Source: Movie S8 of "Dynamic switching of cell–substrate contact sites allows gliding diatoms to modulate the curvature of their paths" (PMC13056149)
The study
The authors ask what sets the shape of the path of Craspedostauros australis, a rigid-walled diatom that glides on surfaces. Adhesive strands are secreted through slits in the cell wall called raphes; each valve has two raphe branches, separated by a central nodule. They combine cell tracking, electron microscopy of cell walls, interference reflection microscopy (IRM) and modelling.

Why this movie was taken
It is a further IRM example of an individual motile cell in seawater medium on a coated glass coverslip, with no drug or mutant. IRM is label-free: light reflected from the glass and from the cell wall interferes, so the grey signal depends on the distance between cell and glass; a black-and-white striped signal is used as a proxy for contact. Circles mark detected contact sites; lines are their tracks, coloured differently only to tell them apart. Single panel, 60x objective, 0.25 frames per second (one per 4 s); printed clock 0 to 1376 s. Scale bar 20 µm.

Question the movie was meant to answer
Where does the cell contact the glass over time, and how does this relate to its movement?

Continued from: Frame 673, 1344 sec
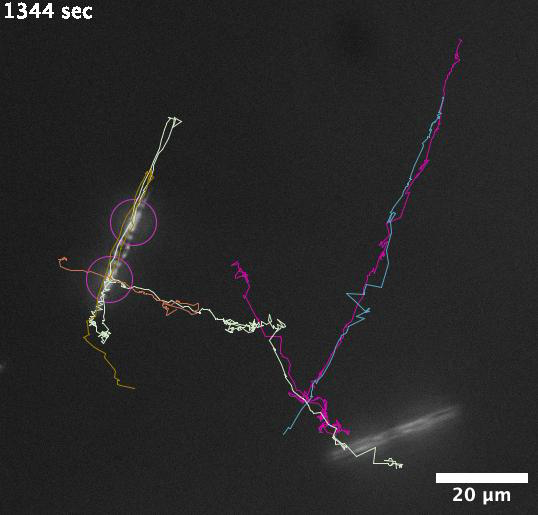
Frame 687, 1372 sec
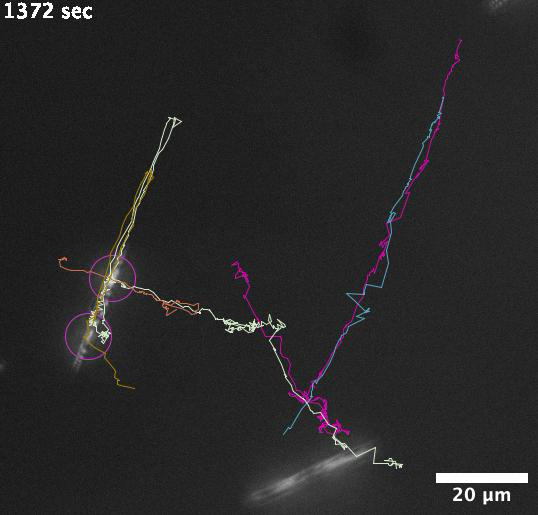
The diatom sustains its third reversal through another dip in drive, so this is now a settled direction. It covers about 4 µm in the first 8 s, only 1–2 µm over the next 8 s, then recovers to about 1 µm/s by the end. Both contacts persist, roughly 12.5–14 µm apart, and the axis stays within about 2°. As before, fluctuating motor pull or strand engagement explains the dip better than lift-off. The leading half has come back to the ground it held during the third tethered turn, but this time it passes straight through, as expected when the other half is also near the glass.

The other diatom, over 45 µm away, stays nearly still while its fringes run lengthwise. By 1360 s broad, patterned areas fill both halves, and it runs at about 1.4 µm/s until 1368 s, then slows as narrow fringes return. It probably rolled onto its raphe-bearing face and off again. Seating may gate drive there, although the tracked cell glides on with an off-centre signal.

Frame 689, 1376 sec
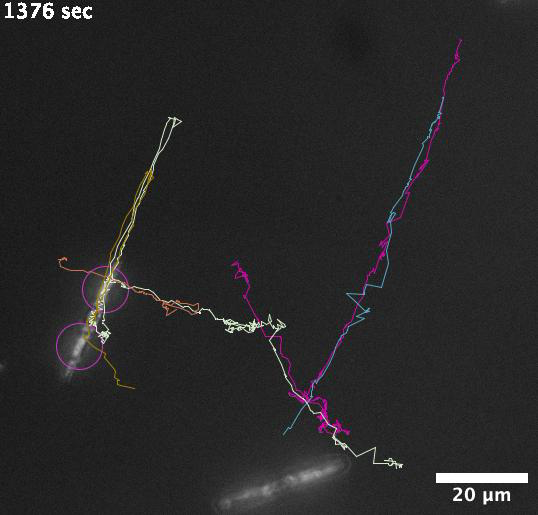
The diatom ends the movie still gliding in the direction of its third reversal, with both halves near the glass. Its contacts, about 13.5 µm apart, advance together by almost 3 µm in 4 s (roughly 0.7 µm/s). The axis turns by only 1–2°, but both contacts step 0.5–1 µm sideways, so a slight roll probably accompanies the raphe-directed glide.

The other diatom, over 40 µm away, regains broad patterned areas in both halves and moves about 7–8 µm (near 1.9 µm/s). Speed has again returned with apparent re-seating, which strengthens the link in that cell, though one 4 s step cannot show which came first.

Overall, the tracked cell's longer straight runs came with both halves down, and its largest turns with one end tethered. Two contacts also accompanied stalls and reversals, so contact pattern probably shapes the path, while motor pull sets speed and direction. IRM cannot measure that pull.

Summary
*Craspedostauros australis* cannot bend its silica wall, so its path depends on where adhesive strands grip and how they are pulled. In the usual model, actin–myosin motors pull the strands along the raphes. The cell began with one contact per half, about 13 µm apart, and glided in stop-start bursts, with front lifts near 172, 192–224 and 232–236 s. From 300 s it stood on its trailing end, turned nearly 90° in two steps, and was down on both halves by 580 s. It reversed by 640 s. Its new leading half then lifted, and it made two more tethered turns: about 50° by 880 s, and roughly 120° between 1056 and 1228 s, partly undone on landing. It reversed again by 1256 s, ran at up to 1.6 µm/s, stalled near 1304–1316 s without lift-off, then reversed a third time and retraced its line to the end. Switching motor pull probably explains the reversals.

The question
The movie answers partly. Where the cell touches is fairly clear: either near both halves (0, 1280, 1376 s) or at the trailing end alone (436, 772 s). With both halves down, the contacts often follow one line, as the overlapping tracks at 1376 s show. With one end down, the cell can turn widely (352–376, 508–540, 828–860, 1056–1228 s). That foothold is not fixed: it creeps toward the raised half, usually below 0.1 µm/s, and carried the cell 5–6 µm almost straight at 300–316 s. So one branch can drive as well as anchor. Contact pattern goes with path shape but does not set speed or direction alone, because two contacts also accompanied stalls, backslips and reversals (608, 920, 1304–1332 s). Some circles sat on haze or rolled edges (320, 756–768 s), and IRM shows neither strands nor force. This is one cell.

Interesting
1. The leading half lifted each time here, and both ends served as the trailing foothold. Pivoting on the trailing end is known in other diatoms (PMC11962607). Some lifts followed a stall (172, 1048 s), so opposing pulls in the two halves, as seen for myosins in this species (PMC11420354), may come first. The rule is not universal: in another IRM movie of this study (S7), the half that lifted had trailed during the preceding run. Labelling strands while imaging from the side, or measuring traction, could test the cause.

2. All three large tethered turns were anticlockwise in this view, although the foothold end changed. In two other IRM movies of the study (S6, S7), one-contact cells turned clockwise, and the S6 cell glided far along wide curves with its front raised. Each cell may thus have its own turning sense, set by raphe curvature or strand pull, with no shared sense. Confidence is low with three cells. Scoring many cells, then imaging their raphes by electron microscopy, would test it.

3. Fringes switched between cross-stripes and lengthwise bands, suggesting the cell rolls. In a second diatom, speed returned with broad patterned contact (1360, 1376 s), so seating of the raphe may gate drive. Rolling is moderately likely; gating is uncertain, because the tracked cell ran with off-centre fringes. Faster IRM combined with 3D imaging of a wall label could show which changes first.

